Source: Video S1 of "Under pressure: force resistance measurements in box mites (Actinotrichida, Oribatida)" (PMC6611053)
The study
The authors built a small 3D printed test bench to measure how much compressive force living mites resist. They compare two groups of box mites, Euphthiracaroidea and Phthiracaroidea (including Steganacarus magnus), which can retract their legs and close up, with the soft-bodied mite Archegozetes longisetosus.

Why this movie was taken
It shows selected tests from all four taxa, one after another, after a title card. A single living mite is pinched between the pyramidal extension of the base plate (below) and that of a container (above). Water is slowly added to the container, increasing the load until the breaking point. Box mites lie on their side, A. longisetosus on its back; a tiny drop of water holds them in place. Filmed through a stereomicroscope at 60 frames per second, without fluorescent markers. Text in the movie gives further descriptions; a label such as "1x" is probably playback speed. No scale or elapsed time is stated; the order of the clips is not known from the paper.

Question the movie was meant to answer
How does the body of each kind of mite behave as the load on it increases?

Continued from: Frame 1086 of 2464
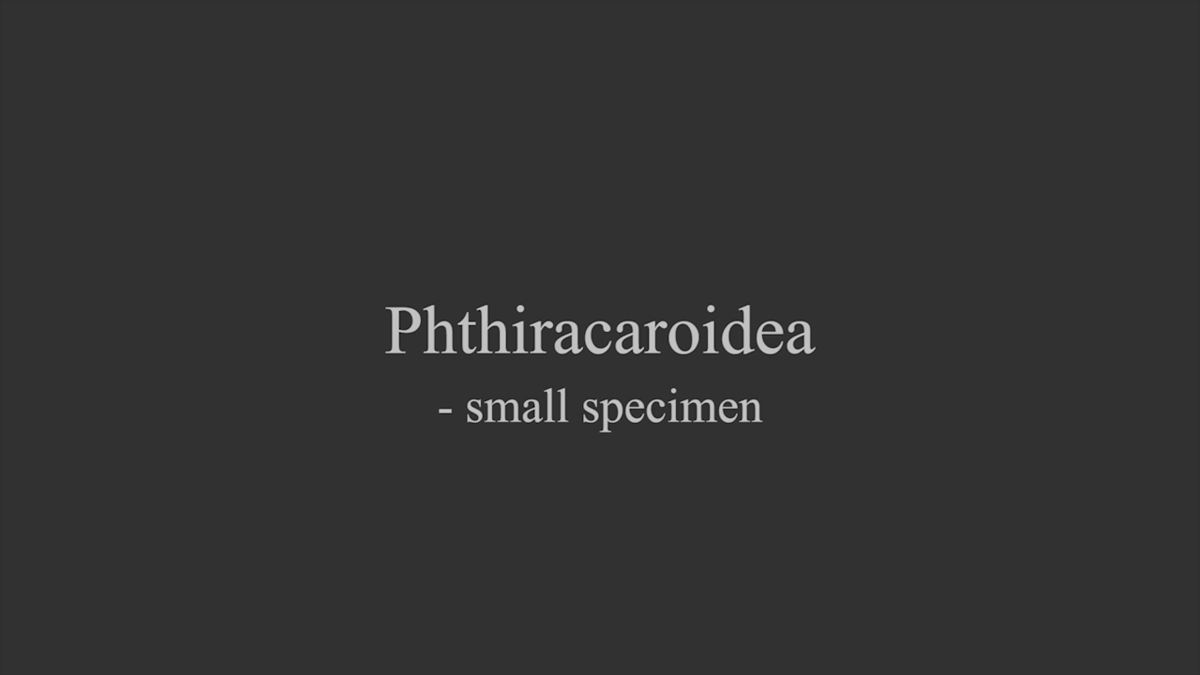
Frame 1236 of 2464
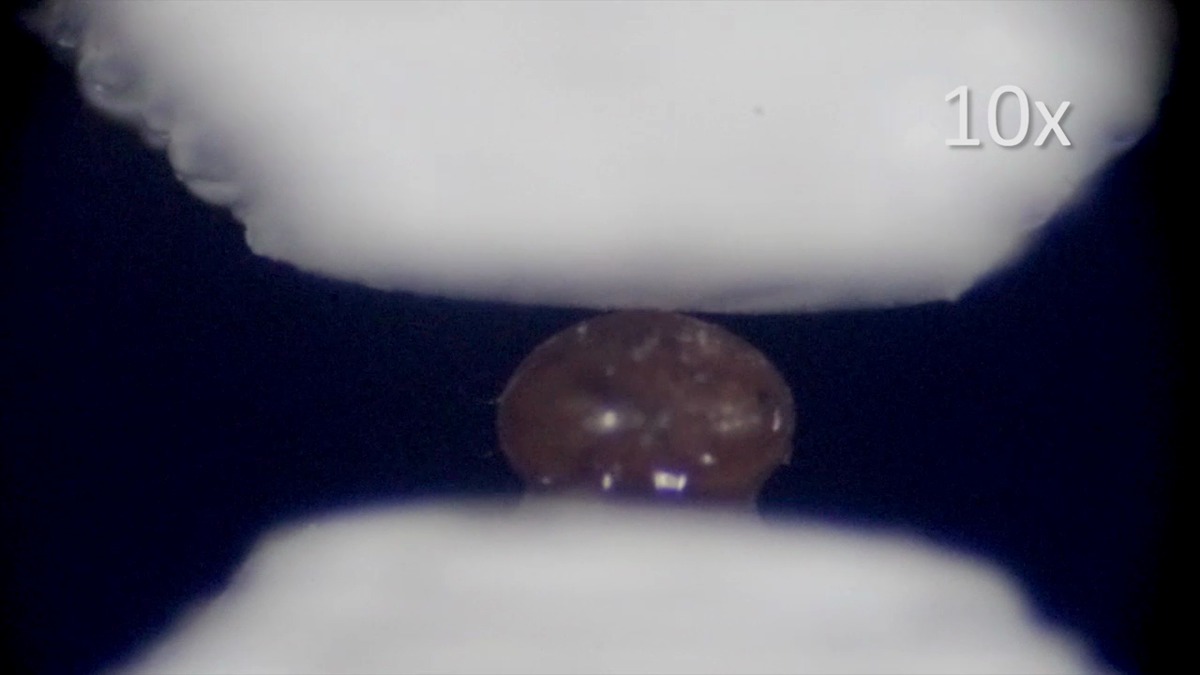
The small phthiracaroid is also fully closed before loading, with no legs showing and no movement, as expected for completed ptychoidy. It lies on its flank with its underside toward us: the smooth, rounded lobe at one end is probably the prodorsum shut like a lid, and the seamed area beside it the ventral plates. These plates look broader than the narrow strip of the euphthiracaroids, in keeping with the phthiracaroid body plan.

When the upper plate reaches the crest of the shell, the whole body appears to settle from a tilted to a level posture, while its length and height stay almost the same. That is probably a rigid shell rocking in its water film, not cuticle yielding. No legs emerge and no crack or leak is visible, though shading by the plate obscures the seams. The label now reads 10x, so the shell may be bearing load for longer than playback suggests.

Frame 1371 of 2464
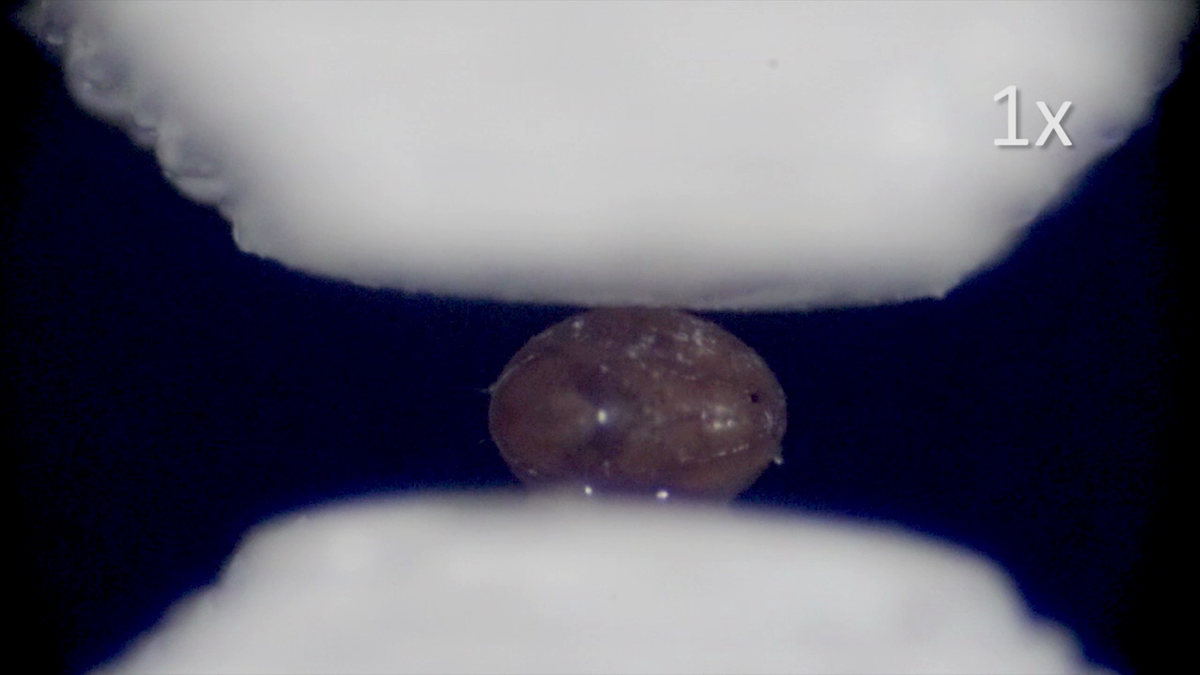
The closed shell of the small phthiracaroid goes on bearing the growing load without visibly yielding. Its height and length stay almost the same and the upper plate barely sinks, even though most of this interval ran at the 10x label and so covers more real time than the earlier 1x stretches. *Archegozetes* had already flattened by this stage of contact, whereas this dome probably passes the force around its hardened notogaster as a stiff arch.

The lid stays shut, with no leg, gap or leak, so any rise in haemolymph pressure has not forced ptychoidy open as it did in the second euphthiracaroid. The ventral plates could be bulging slightly toward us, which this view would hide.

The seams between plates look sharper, but the mounting water is also shrinking back around the lower flank, so drying explains this better than joints opening. Stillness cannot tell us whether closing muscles or the clamped shell hold it shut.

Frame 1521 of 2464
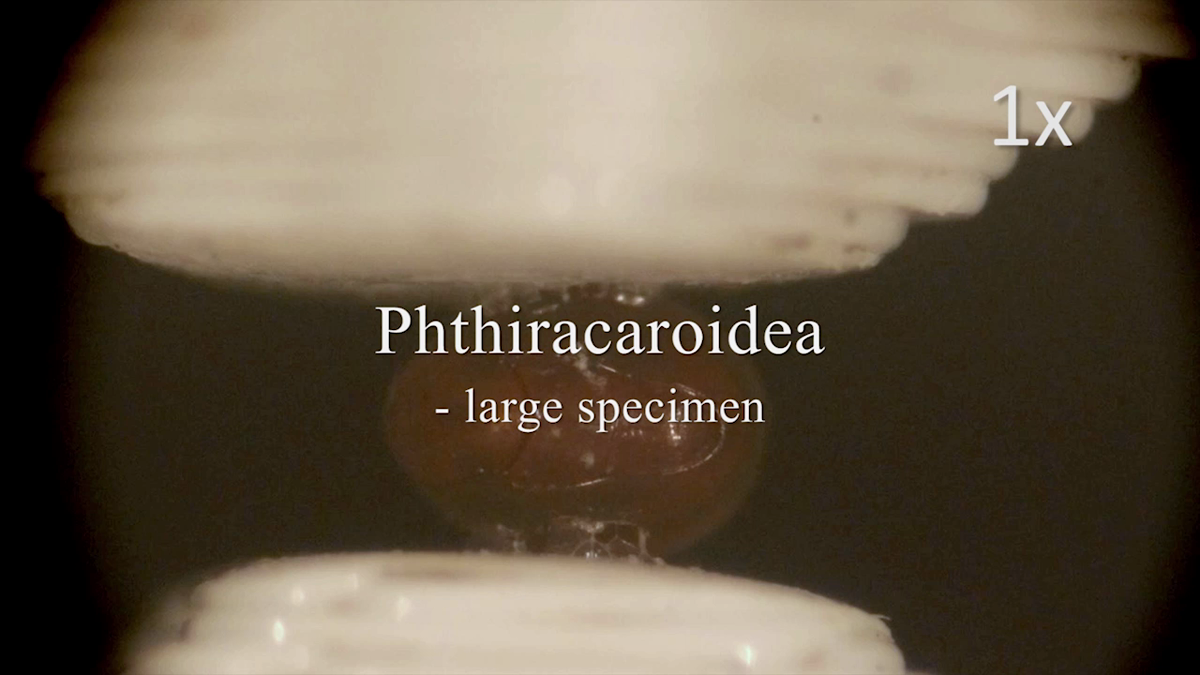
The small phthiracaroid's shell fails all at once, without first losing closure. It is still domed and shut at the start, but within 5 frames at the 1x label only a thin dark layer remains between the plates. No legs were seen to emerge beforehand. After so little flattening, this again points to brittle fracture or buckling of hardened cuticle, so the notogaster and lid seem to have held until the whole arch gave way, though the first crack is not resolved.

Brownish material now fills the gap beyond one end of the former body, apparently opposite the lobe taken as the lid. It is probably gut contents and haemolymph driven out through the breach, perhaps with shell fragments. The remains then stay still, with no recoil.

A large phthiracaroid follows, rounded and apparently closed, with seams visible and no legs evident behind the caption. Glistening material at its upper and lower flanks is probably mounting water, so load cannot yet be judged. Magnification may differ, so its size cannot be compared directly.

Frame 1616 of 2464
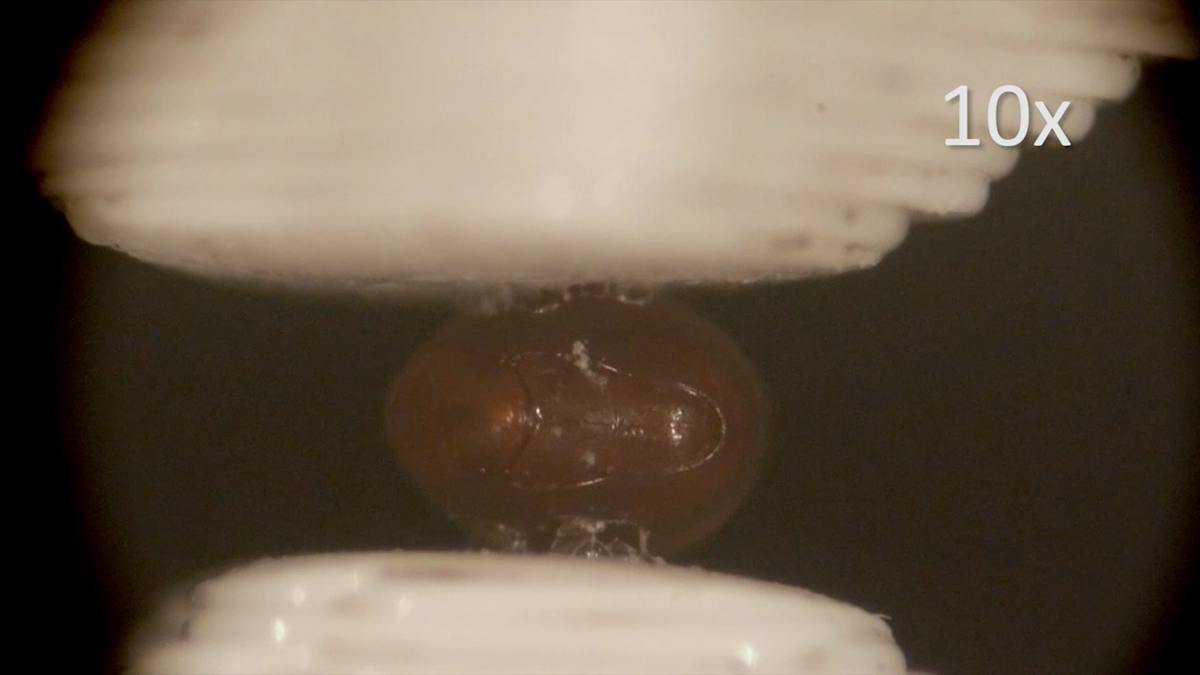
The large phthiracaroid stays locked in ptychoidy and does not visibly yield. Its height, length and rounded outline hold steady, even after playback rises from 1x to 10x, and no leg, gape, crack or leak appears. The upper plate already seems to rest on the upper flank through glistening material and does not noticeably sink, so any load is probably still within what the shell bears elastically.

With the caption gone, the underside is readable. A smooth lobe meeting a curved seam is probably the prodorsum shut as a lid, and behind it lie the paired genital and then anal plates, divided by a midline and a cross seam and framed by the notogaster's rounded rim. These broad plates do not visibly bulge or sink, giving no sign yet that rising haemolymph pressure is moving them, though movement directly toward us would be hard to see. Such stillness cannot distinguish muscular closure from passive clamping.

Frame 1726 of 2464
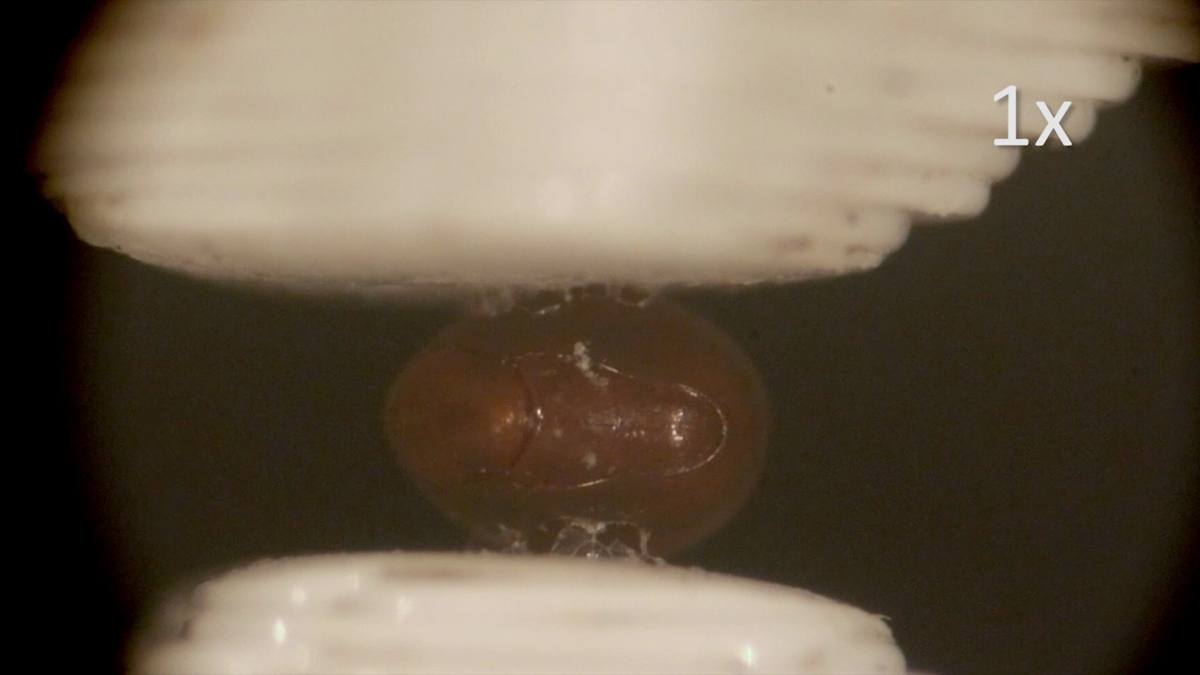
The large phthiracaroid still holds its closed shell under load, with no visible yielding. Its height, length and rounded outline match the earlier view, the upper plate does not measurably sink, and no leg, crack or leak appears. Roughly the first half of the interval plays at 10x, so if water was being added throughout, the notogaster has borne a growing force for much longer than it seems, with deformation too small to see here.

The lid seam, the glints on the ventral plates and the rim around the presumed anal plates keep their places. Any rise in haemolymph pressure has therefore not visibly tilted these plates, although a small movement straight toward us would escape this view. The seams do not gape, so ptychoidy remains intact. As before, this stillness cannot show whether the closing muscles are still working.

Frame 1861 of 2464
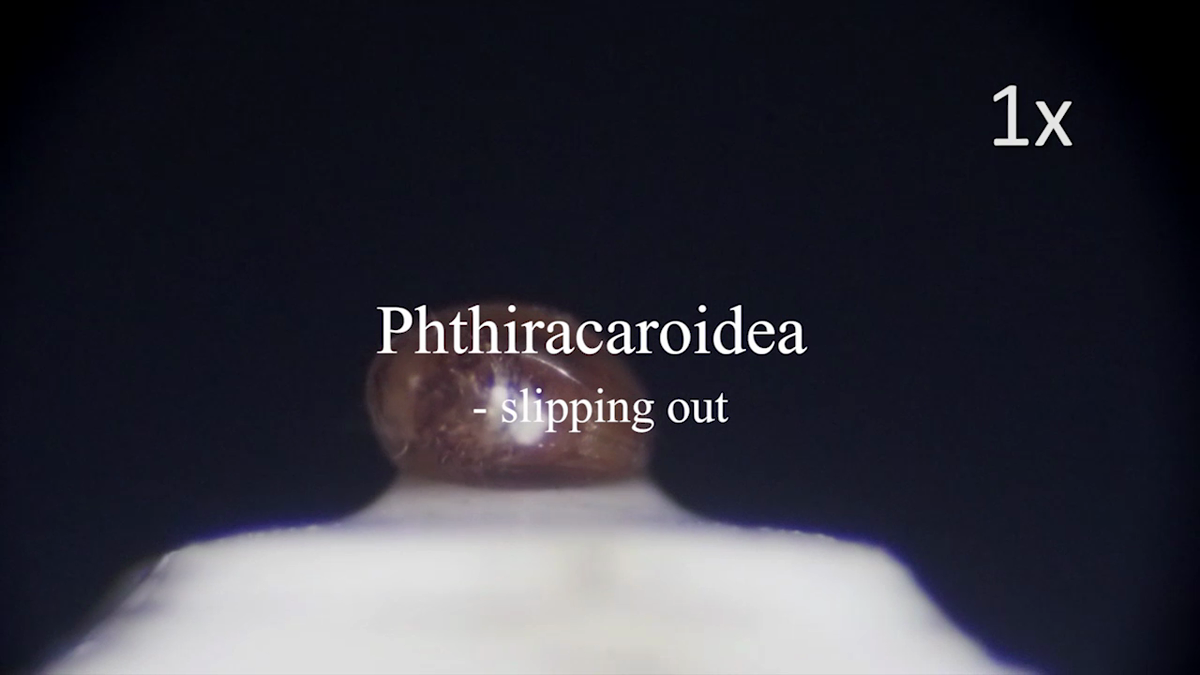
The large phthiracaroid's shell breaks without first opening, and here the remains give better evidence of brittle fracture. It is still domed and shut at the start, yet within 5 frames at the 1x label it is a thin crushed layer, and no legs were seen to emerge. A stiff, curved, sharp-edged piece projects beyond the end opposite the lid, probably a shard of notogaster. Holding its curve suggests hardened cuticle that snapped rather than stretched. The pale material beside it may be soft tissue or fluid driven out as the body cavity burst. The remains then barely change, with no recoil, and the first crack is again hidden.

Another phthiracaroid now rests on the lower support, with no upper plate yet in view. It is not fully shut: between the letters of the caption, leg parts and a white clump show on its underside behind the prodorsum. The caption announces slipping out: a smooth, stiff dome offers little grip, so an off-centre squeeze could probably eject the mite before its cuticle fails.

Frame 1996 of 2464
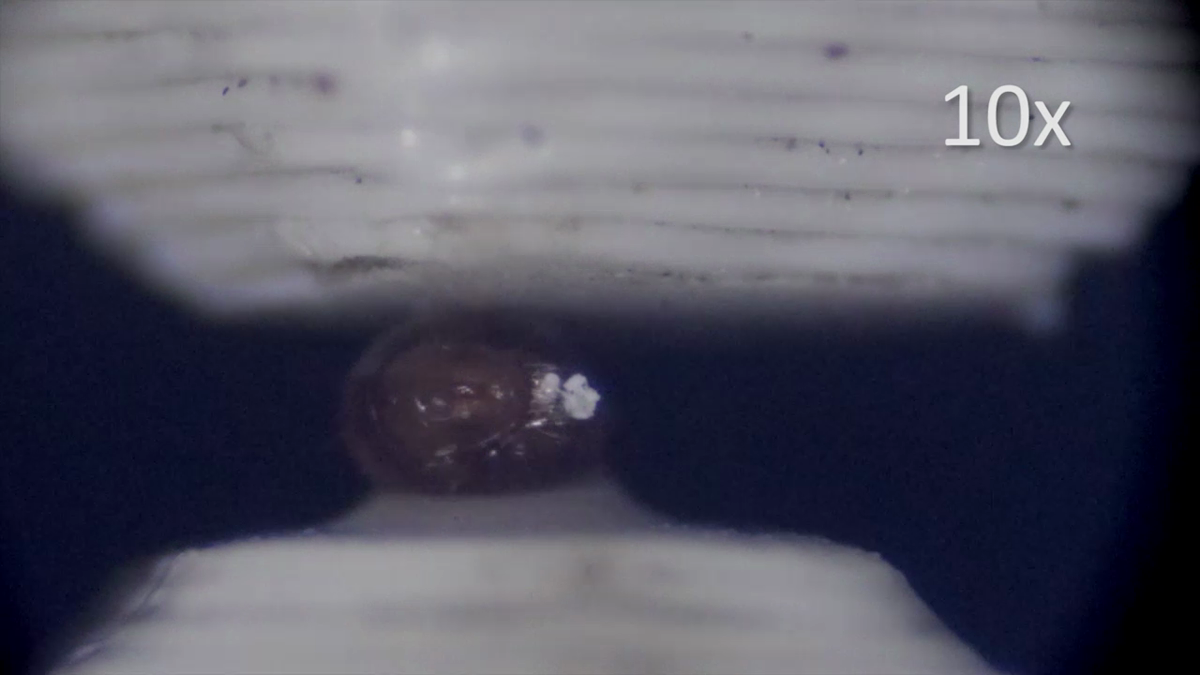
The phthiracaroid is active before loading, with its legs out and working. At the 1x label the front of the body pushes outward into a blunter point, probably the prodorsum lifting, while bristly leg tips gather around a white clump on the underside behind it. The legs seem to grip or knead this clump, which shifts among them, so it is probably debris held by the claws of a mite that has no ground under its feet.

At 10x the front draws back to a rounded outline and the legs keep shifting the clump. As the upper plate comes down, the view of the body changes: a smooth lobe, probably the prodorsum, now faces us, and the bristly legs reach back along the underside to the clump, which lies near the hind end. The plate may have turned the mite, or its legs may have.

The lid has thus begun to lower, but ptychoidy is not complete, since leg tips and setae still show beside the clump when the plate is overhead. The dome keeps its height. Contact looks imminent or just made, and the mite has not slipped.

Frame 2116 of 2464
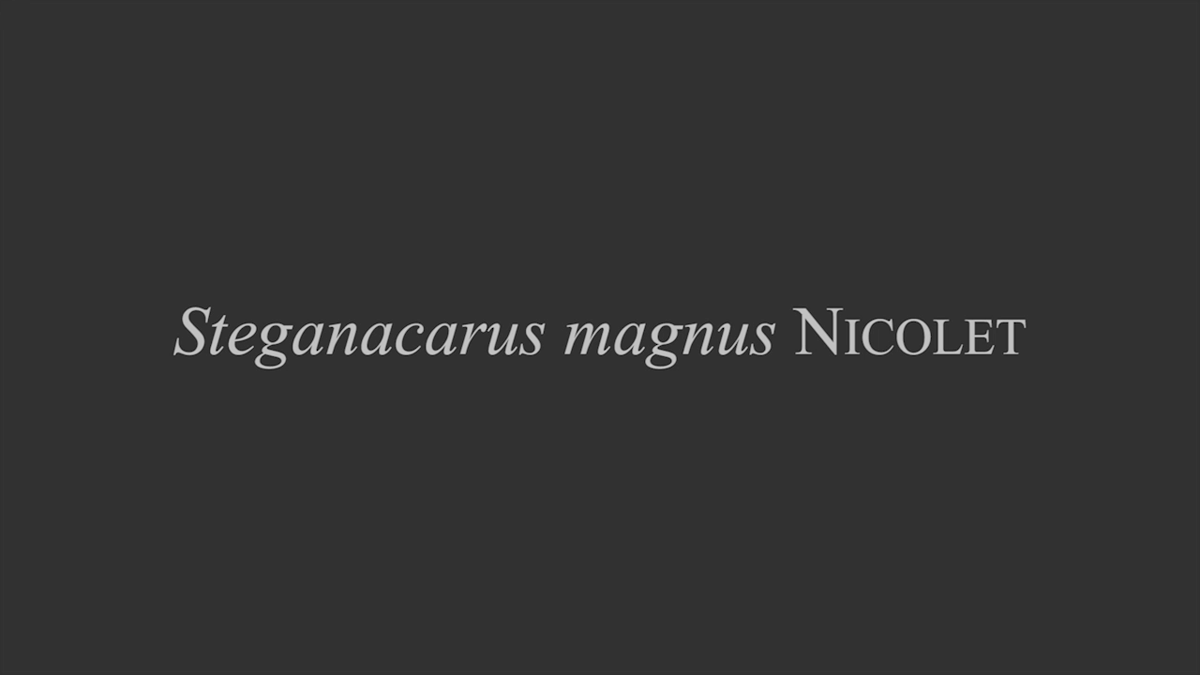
The phthiracaroid completes ptychoidy under the plate and then escapes the squeeze by slipping out instead of breaking. Early in the interval, near the end of the 10x stretch, the last leg tips vanish within about 5 frames and the lid closes, leaving the white clump stranded at its edge. This is the one active closure seen in the series. Muscles probably pulled the legs in and swung the lid shut, perhaps in response to touch by the plate, though the trigger is not shown.

The closed mite then keeps its height between the plates, and the gap does not measurably change. It turns within about 5 frames at the 1x label, carrying the clump to the hind edge, and no more than 5 frames later the rounded body sits in front of the plates, out of focus because it is closer to us, and the upper plate has dropped.

The hardened notogaster deforms too little to flatten against a surface, so an off-centre load probably rolled the mite and pushed it sideways, helped by the water film. With the clump and seams no longer in view, its smooth back probably faces us. No leg, leak or fragment appears, though blur could hide a fine crack. Ejection was probably passive, and a smooth closed body might similarly slip from a predator's jaws.

*Steganacarus magnus*, a phthiracaroid, is named next but not yet shown.

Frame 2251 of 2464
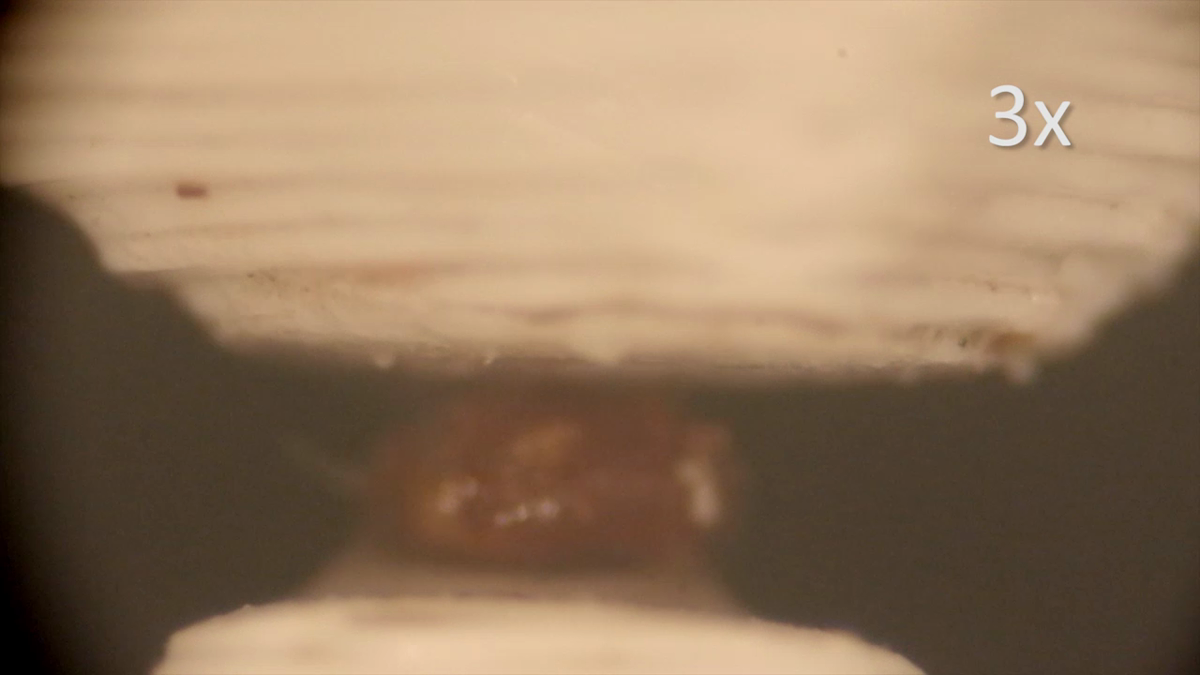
*Steganacarus magnus* meets the plate already shut in ptychoidy. No legs show, nothing stirs, and the body keeps its length and height as the upper plate arrives near or just at the upper flank. The closing movement itself is not shown, so stillness alone cannot tell us how hard the muscles are holding.

Its underside faces us. The finely pitted pair behind the front end is probably the genital plates, with the anal plates set in the rounded area behind them and the notogaster's rim around both. In front, the prodorsum probably forms the lid, partly hidden by pale crust that looks like adhering soil. The thin projection at the hind end could be a seta or a fibre.

From other work, phthiracaroid cuticle is stiffened with calcium carbonate, and this is a large species, so its dome may bear a high load. The later dimming and blur are shading and lost focus, not yielding; no gape, crack or leak is visible.

